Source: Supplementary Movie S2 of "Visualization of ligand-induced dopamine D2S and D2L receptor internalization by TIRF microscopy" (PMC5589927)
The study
The authors use fluorescent ligands (agonists and antagonists carrying the dye Cy3B) and TIRF microscopy, which lights only about the lowest 100 nm of a cell, to follow the short (D2S) and long (D2L) forms of the human dopamine D2 receptor in living CHO cells, and compare how they respond to ligand.

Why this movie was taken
It is the agonist example; a companion movie shows D2S labelled with a fluorescent antagonist. A single CHO cell stably expressing D2S was incubated with fluorescent agonist 2b (10 nM, 1 h, 37 °C), washed, and filmed at about 24 °C. One greyscale panel: bright signal is the Cy3B-labelled ligand (561 nm excitation); the receptor itself carries no fluorescent tag. First 100 frames of the recording, 50 ms exposure, 19.32 frames per second, clock 0 to 5.148 s. Scale bar probably 10 µm (given for the matching still figure, not for this movie).

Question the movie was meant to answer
How is the ligand signal distributed over the cell, and how do the spots differ in brightness and movement over a few seconds?

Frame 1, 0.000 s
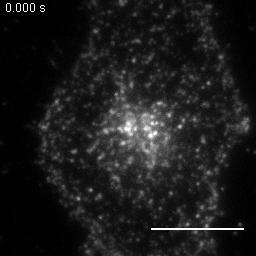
The adherent CHO cell carries the short dopamine D2 receptor, D2S, a seven-helix receptor that normally signals through Gi/o to lower cAMP. In other work, agonist-activated D2 receptors can also be phosphorylated, bind arrestin and enter clathrin-coated pits, from which they are internalised and then recycled or degraded. Only the Cy3B agonist is visible here, so each spot reports ligand, presumably receptor-bound, and unoccupied receptors are dark. TIRF restricts the view to the basal membrane and any vesicles just above it.

After an hour with agonist at 37 °C, the cell holds ligand in at least two arrangements. Many dim, diffraction-limited spots dot the basal membrane and crowd along the cell margin, as expected for single receptors or small groups. Near the middle of the cell, much brighter spots gather within a diffuse haze. These probably hold many ligands each, perhaps in endosomes that collected internalised receptor, with the haze coming from ligand slightly deeper in the cell. Clustering in the membrane, or closer contact with the glass there, could also raise the signal. The few faint spots outside the cell suggest little ligand sticks to the glass. The following seconds will test whether bright and dim spots move differently.

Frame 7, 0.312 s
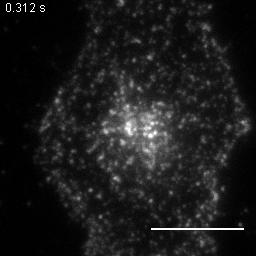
Within a third of a second, part of the ligand-bound D2S at the cell surface has redistributed, while the ligand-rich structures at the cell centre have hardly moved. Along the margin only about a third of the spots are still found at their first positions, as expected where many receptors diffuse laterally in the membrane. In other work, single D2 receptors at 37 °C diffused at a median of about 0.1 µm²/s, with about a fifth immobile (PMC5913388); at that rate a receptor covers roughly 0.3 µm in this time, probably less at 24 °C. Spots crossing one another and dye flicker also contribute, so individual paths in the crowd are uncertain.

Away from the margin the membrane is less mobile: about half of the spots on the basal surface outside the centre keep their positions, five hundred nanometres or more from the next one in many cases. They may be receptors confined by the cortical actin mesh or held in coated pits, or ligand already inside small vesicles near the membrane.

The brightest central spots keep their arrangement, so none is being carried along quickly by motors. That fits tethered or paused endosomes, but clusters held in the membrane would look the same, so their identity remains open.

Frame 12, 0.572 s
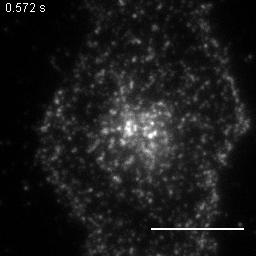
Ligand-bound D2S keeps reshuffling in part of the basal membrane, while the ligand-rich structures around the cell centre hold their places for another quarter second. The two brightest central groups and a bright spot just below them stay put, although their fine outlines flicker. Between them and the margin the surface is mixed: the dimmest spots mostly lose their places within a few frames, but most of the brighter ones do not move, so slow ligand is not limited to the centre. Brightness seems to mark immobility, as it would if bright spots were small clusters, pits or vesicles holding several ligands and dim ones were single mobile receptors.

Not all of the central pool is punctate. A straight rod nearly 2 µm long, if the scale bar is 10 µm, lies beside the centre and persists in every frame, as does a fainter curved strand nearby. Isolated receptors would not hold such a shape. Tubular endosomes, which in other work help recycle GPCRs, are a plausible explanation, but folds in the basal membrane could look similar.

A faint thread beyond the margin becomes clearer during this interval, perhaps a filopodium or retraction fibre carrying a few labelled receptors.

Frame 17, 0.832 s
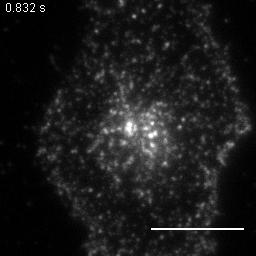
The slow, ligand-rich pool stays in place, but its smaller members now prove less stable than its core. The two central groups and the rod hold their positions and the curved strand becomes better defined, while the bright spot just below the centre dims over several frames without travelling sideways; it loses part of its signal but does not disappear. A hooked cluster between it and the rod also weakens and loses its shape. Uniform bleaching should have dimmed the neighbours too, unless these structures carry only a few dyes. A vesicle rising even tens of nanometres in the evanescent field would dim this way, as would receptors leaving a membrane cluster.

Beside the central groups, two compact spots brighten in the last few frames. They could be vesicles approaching the membrane or receptors briefly meeting; neither shows a clear inward path, so delivery to the pool is not demonstrated.

Toward the margin, dim spots keep reshuffling, consistent with continued receptor diffusion.

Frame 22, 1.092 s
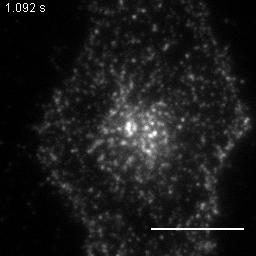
The ligand-rich pool keeps its core fixed while structures beside it change within a quarter second. The rod beside the centre gains signal along its middle and inner part, which stand out about half again as strongly as at the start of the interval, so its line reaches closer to the pool. More ligand-bound receptor in an existing tubule, or a tubule or fold settling closer to the glass, could do this; no spot is seen moving along it.

The curved strand next to the right-hand central group develops into a small open loop, most intense at its lower end, while a compact spot alongside it dims. A tubular endosome bending, or vesicles shifting against it, could do this; overlapping dim spots could mimic a loop. Another spot farther below the centre fades in place within a few frames, again without a track showing where its ligand went.

Low intensity does not always mean mobility: two neighbouring spots just outside the haze hold their spacing throughout, consistent with receptors trapped in coated pits or corralled by cortical actin. Along the margin, a ligand-rich crescent in the concave edge becomes more broken up, probably as surface receptors diffuse along the edge, although small edge movements against the glass could contribute. The thread outside the cell flickers but is still present, as a thin process carrying a few labelled receptors might.

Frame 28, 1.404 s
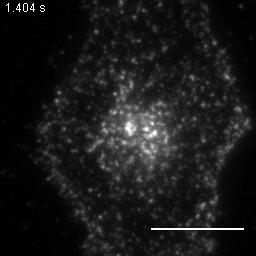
The agonist-labelled D2S at the basal membrane keeps some spots in place while their signal falls, and the densest central ligand pool stays anchored. The two neighbouring spots outside the haze, which I took as trapped receptors, keep their spacing but lose roughly a quarter of their brightness almost in place over the last few frames; both are still visible. Dimming without travel suggests partial loss of signal rather than escape by diffusion: a few dyes bleaching or blinking, ligand dissociating, or a pit or vesicle moving inward could each do this. Nearby, another spot becomes distinct midway through the interval and persists, as does one farther below the centre, perhaps receptors pausing in small confined zones.

Within the pool, the two central groups and the rod remain fixed, but the loop's intense lower end weakens and its outline becomes less clear, so a stable looped tubule is less likely than a shifting group of vesicles or membrane clusters. Marginal receptors keep reshuffling: the crescent's separate bright patches give way to a dimmer, more even band, consistent with lateral diffusion.

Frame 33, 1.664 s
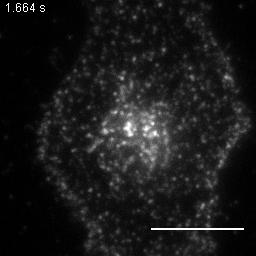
The ligand-rich pool changes along its flank while its core stays anchored. Beside the right-hand central group, a short segment of ligand signal becomes part of a longer, beaded strand over the last few frames, reaching about 3 to 4 µm if the scale bar is 10 µm. Motors typically pull membrane at around 1 µm/s, too slow to build that length in a quarter second. More probably, an existing tubule or row of vesicles settled closer to the glass, or separate spots happened to line up; a membrane fold is also possible. The former loop has broken into irregular patches, further weakening the idea of a stable looped tubule.

The two central groups and the rod hold position, although the left-hand group looks more elongated, perhaps because it contains several unresolved vesicles or clusters that shift or flicker independently. Receptors along the margin keep reshuffling, while several isolated spots on the basal membrane stay put, so mobile and confined ligand-bound receptors still coexist.

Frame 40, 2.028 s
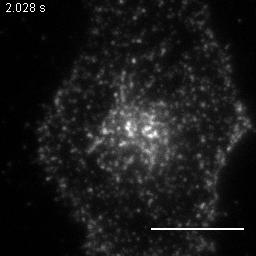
The ligand-rich pool keeps its anchored core while the structures around it prove short-lived. The beaded strand beside the right-hand central group weakens and breaks into separate spots within about 0.3 s, so it was more likely a chance alignment of vesicles or membrane clusters than a tubule settling against the glass. The right-hand group itself, earlier several spots, now looks like a small open ring. Ligand on the rim of an enlarged endosome could give this shape, but so could a few vesicles or clusters flickering independently. The rod still persists unchanged, which keeps it the best candidate for a real tubule or fold.

At the surface, a bright marginal cluster breaks up within a few frames, as expected if a few crowded receptors diffuse apart, although bleaching could contribute. Along the concave edge, the ligand band becomes patchier and strongest near the protruding corner. By contrast, a compact spot above the centre stays put, probably a confined receptor group.

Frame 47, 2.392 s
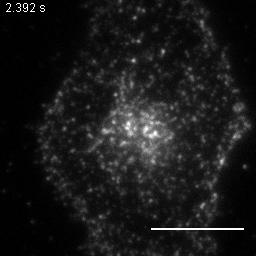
The ligand-rich pool keeps its anchored core, but the ring in its right-hand group resolves into separate spots by the end. That makes the enlarged endosome I suggested less likely than several neighbouring vesicles or membrane clusters varying independently. On this group's outer flank, ligand signal builds over the last few frames into a short, hooked projection. No spot can be followed outward from the core, so small carriers coming closer to the membrane, or receptors meeting there, fit better than motor transport. The rod remains in place.

At the surface, a spot on the concave margin brightens in the last two frames while dim neighbours reshuffle, probably diffusing receptors crowding briefly. The compact spot above the centre and a few others nearby stay put, supporting confinement.

Outside the cell, a spot appears partway through and then stays fixed, probably free ligand landing on the glass. Some new spots on the cell could likewise be ligand arriving from solution rather than receptors moving in.

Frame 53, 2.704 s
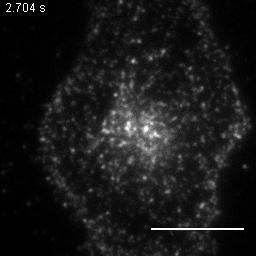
Ligand-bound D2S along the margin gathers only briefly, while the central ligand pool keeps its core. The bright spot on the concave edge fades about 0.1 s into this interval, after some 0.2 s in all, and loosens into several dim patches. A rounded patch near the protruding corner breaks up over the same period. Receptors diffusing at the rate quoted earlier would move about 0.2 to 0.3 µm in 0.15 s, enough to disperse such small gatherings, so chance crowding fits better than stable clusters. Bleaching or small edge movements could add to the loss.

In the pool, the hooked projection has gone within a frame or two, so it was probably a transient overlap of spots rather than carriers settling near the membrane, as I suggested. The two central groups stay in place, and the right-hand one keeps two neighbouring bright spots, supporting separate vesicles or membrane clusters. The rod keeps its line and nearly the same brightness. The compact spot above the centre remains confined.

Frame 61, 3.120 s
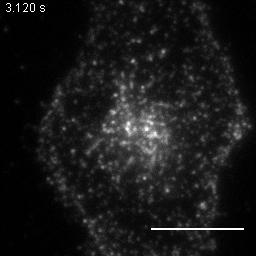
The rod beside the centre stays one continuous, straight line through this interval, with its brightness varying by little more than a tenth. It has now held the same place and angle for three seconds, which strengthens the case for one continuous membrane structure, a tubular endosome or a fold, over a chance row of receptors. The two central groups also hold their places, while fine strands around the right-hand one change too quickly to count as remodelling.

At the rod's outer end, a ligand spot becomes slightly brighter for roughly 0.15 s and then dims without moving away. The change is small enough for dye fluctuation, though a second receptor passing through the same zone or a small change in height could also explain it.

Several isolated spots persist at the surface, including one just inside the lower concave margin, although dim neighbours keep reshuffling; confinement therefore occurs near the edge too. The ligand spot on the glass disappears, probably through bleaching or detachment, showing that a spot can vanish without receptor trafficking.

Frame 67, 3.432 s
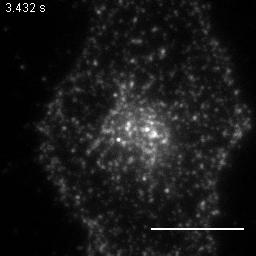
A compact, very bright ligand spot switches on between the rod and the left-hand central group within one frame, about 0.05 s, and stays fixed in the next. No dimmer spot is seen approaching, so surface receptors gathering there by diffusion is unlikely. A ligand-loaded vesicle dropping steeply into the evanescent field could do this, as could ligand or a small aggregate binding from solution, or dye leaving a dark state. The spot has not spread, so the frames give no sign of fusion and release into the membrane. A faint spot that briefly appears outside the cell keeps arrival from solution plausible.

The rod holds its line and ends the interval clearer, again favouring a continuous tubule or fold. Below it, a faint curved strand becomes traceable, but it may be aligned spots. The central groups remain anchored, while ligand near the protruding corner loosens into a patchier pattern, consistent with mobile surface receptors.

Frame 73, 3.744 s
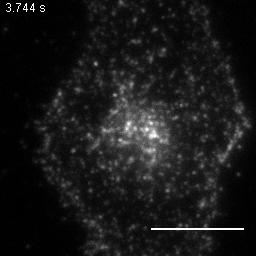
Along the concave edge below the protruding corner, ligand-bound D2S that was in scattered patches forms a nearly continuous line, 3 to 4 µm long if the scale bar is 10 µm. It builds over about 0.15 s and is still there at the end. Receptors diffusing independently could cover the short distance to the edge, but would be unlikely to line up along all of it, so this weakens my earlier reading of chance crowding there. The middle of this stretch was nearly as bright between about 1 and 2 s, which also points to the edge itself. The edge membrane may have settled closer to the glass or folded, placing more receptors in the evanescent field; actin cables often tension concave edges in other cells, but none is labelled here.

The very bright spot near the left-hand central group loses about half of its signal within 0.15 s without visibly spreading, but a dimmer spot remains there to the end of the interval. A vesicle delivering its receptors to the membrane should have left a spreading patch, so fusion is not supported. Some of several dyes blinking or bleaching, or a carrier rising slightly while staying nearby, fits the partial loss.

The two central groups stay anchored, while the rod's outer end becomes less distinct, perhaps flickering. Outside the concave edge, a new spot stays fixed, probably ligand on the glass.

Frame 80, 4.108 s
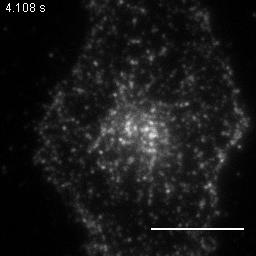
Along the concave edge, ligand-bound D2S loses its continuous line within about 0.2 s, separating into a patch near the protruding corner and another at the inner bend. The gap persists to the end. A fold or a newly settled strip of membrane would probably have lasted longer, so my preference for that explanation was too strong: receptors diffusing along the edge and briefly filling it remain plausible, though local lifting of the edge or dye loss could also open the gap.

Within the ligand-rich pool, both central groups stay anchored and the rod keeps its line at steady brightness. In the last few frames signal fills the short gap between the rod's inner end and a bar-shaped cluster beside the left-hand group, so the two look joined; a continuous tubule coming into view or a few receptors crossing the gap would look alike. A fainter strand below the right-hand group grows clearer and persists, close to where a curved strand lay in the first second, so it may be another lasting tubule rather than a new one.

A short row of spots between the pool and the margin largely holds its arrangement, consistent with confined receptors. One spot on the glass beside the edge persists while a lower one fades, probably by bleaching, detachment or blinking.

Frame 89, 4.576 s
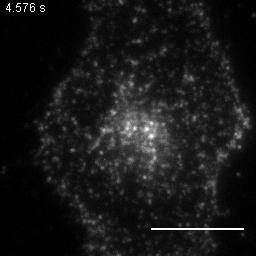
Over nearly half a second, ligand-bound D2S along the concave edge keeps reshuffling. The compact patch at the inner bend loosens within about 0.2 s and never regains its original form, while the patch near the protruding corner changes shape without joining it. The two do not re-form a line, which fits mobile receptors gathering only briefly, although edge height and dye loss remain possible.

In the ligand-rich pool, both central groups hold position. The strand below the right-hand group persists but changes from a smooth curve to a beaded one, while its fainter lower continuation disappears. Aligned vesicles or membrane clusters could look like this, as could one tubule with a few flickering dyes. The rod keeps its place and angle and still runs up to the bar-shaped cluster beside the left-hand group, so together they trace a bent line, as a lasting tubule or fold would.

Between the rod and the nearer cell margin, a spot switches on within one frame, holds for about 0.15 s and switches off as abruptly. Blinking, or a ligand binding briefly from solution, fits such square steps better than receptors drifting together. The lower glass spot I reported as fading is still present, so it had flickered rather than bleached or detached.

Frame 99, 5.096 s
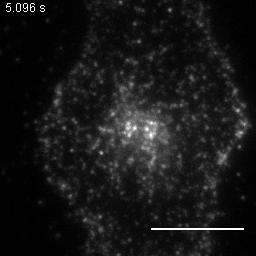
Ligand-bound D2S gathers again at the inner bend of the concave edge: the patch is loose at first, then becomes compact and about a quarter brighter over the last 0.25 s. The bend has stayed brighter than neighbouring stretches of edge for most of the recording, so purely chance crowding is less likely. A local confinement zone, a small fold or closer contact with the glass could each favour signal there; new receptors need not have arrived.

Just inside that bend, one spot brightens almost in place over about 0.25 s, becomes one of the brightest on the surface, and vanishes within a single frame with no spreading patch. Loss in one step suggests one emitter bleaching, blinking or dissociating, perhaps after its carrier had drawn closer to the glass; fusion that spread labelled receptors into the membrane is not supported.

In the ligand-rich pool, both central groups remain anchored to the end. The rod weakens and looks broken in the last frame or two along the same line, while a spot beside it brightens in place, probably confined receptors or dye fluctuation.

Outside the opposite margin, a fixed spot appears and later dims, probably ligand on the glass. Over five seconds, a changing surface population coexists with many stationary spots and a brighter, nearly stationary pool. Endosomes remain plausible for that pool, but ligand signal alone cannot prove internalisation.

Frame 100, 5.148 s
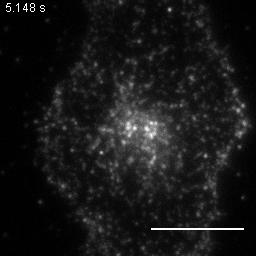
Ligand-bound D2S shows no clear reorganisation in this last 0.05 s, a single frame step. The patch at the inner bend of the concave edge is already looser and about a fifth dimmer. At the diffusion rate quoted earlier, a receptor would move only about 0.15 µm in that time, while the patch is roughly 1 µm across if the scale bar is 10 µm, so dye flicker probably contributes alongside diffusion. Its brief compactness is therefore weaker evidence for a confinement zone or fold than my last note implied.

Just inside that bend, a spot brightens again within about 0.2 µm of the one that vanished a third of a second earlier. A dye returning from a dark state or a second ligand held at the same small site would both fit; with no later frame they cannot be told apart. Both central groups, the rod and the short strand below the right-hand group keep their places, so the recording ends with the slow, ligand-rich pool still anchored. Whether it is endosomal would need a compartment marker or removal of surface-bound ligand.

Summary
D2S is a Gi/o-coupled receptor of the plasma membrane; in other work, agonist can drive its phosphorylation and internalisation in CHO cells (PMC5491503). Here only the Cy3B agonist is visible, so spots report ligand, presumably receptor-bound, at or just above the basal membrane. From 0 s, the CHO cell holds ligand in two broad arrangements: dim spots across the basal membrane and margin, and a ligand-rich central pool within a haze. Most of the dimmest spots change place within a few frames, as laterally diffusing receptors would, while about half of all spots outside the centre, and most of the brighter ones, stay put for at least 0.3 s. The two central groups stay anchored to 5.148 s, although their fine structure flickers; an apparent loop (1.1 s) and ring (2.0 s) come apart. A rod beside the centre keeps one line throughout; its middle and inner part brighten between about 0.8 and 1.5 s. Ligand along the concave edge forms a line near 3.7 s and splits by 4.1 s, while the inner bend stays relatively bright. A few spots switch on or off within one or two frames. No vesicle transport, fusion or uptake can be followed.

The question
Ligand is spread over the whole basal surface, with many dim spots, a margin up to about twice as bright as the membrane inside it, and a much brighter central pool. Brightness and immobility go together all over the cell, not only at the centre: after 0.3 s, roughly a third of the dimmest quarter of spots but about four fifths of the brightest are found in the same place, against one in ten by chance. In the companion antagonist movie there is no such pool, and even the brightest spots mostly lose their places, so the stationary bright population goes with agonist in these two cells. The frames at 0.000, 1.092, 2.392, 3.744 and 5.148 s show the anchored core amid a changing surface pattern. Crowding and flicker still prevent reliable tracks or ligand counts per spot. This movie alone cannot show that the pool is internalised. In the companion movie of another agonist-labelled cell, borohydride, which presumably destroys the dye it can reach at the surface, removes most signal from the margin and outer membrane but leaves a central cluster and scattered spots. That supports a protected, probably internal pool, without testing it in this cell.

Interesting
First, the rod, with fainter strands, extends away from the pool and keeps its place for five seconds; averaging the frames shows further short strands around the pool that recur in the same places. They could be recycling tubules, which in other cells carry Rab11 and can exceed 2 µm (PMC4520680), or basal membrane folds. I am fairly sure the rod is one lasting structure, unsure which. Rab11 or SNX1 and membrane markers, plus borohydride or an acid wash on the same cell, would help separate these.

Second, the inner bend of the concave edge is brighter than neighbouring stretches for most of the movie and fluctuates by about a tenth. Local confinement or closer contact with the glass could favour it; confidence is moderate that the site is special, low about why. An untargeted membrane dye imaged alongside should brighten there too if contact is the cause; actin disruption would test confinement.

Third, fixed spots come and go outside the cell after washing, some at the same site more than once, but their number shows no steady rise over five seconds. That fits a little ligand stuck to the glass that blinks, or a steady exchange with solution, rather than build-up; confidence is moderate. Some spots that switch on and off on the cell may have the same cause. Cell-free controls and excess unlabelled antagonist would test this.

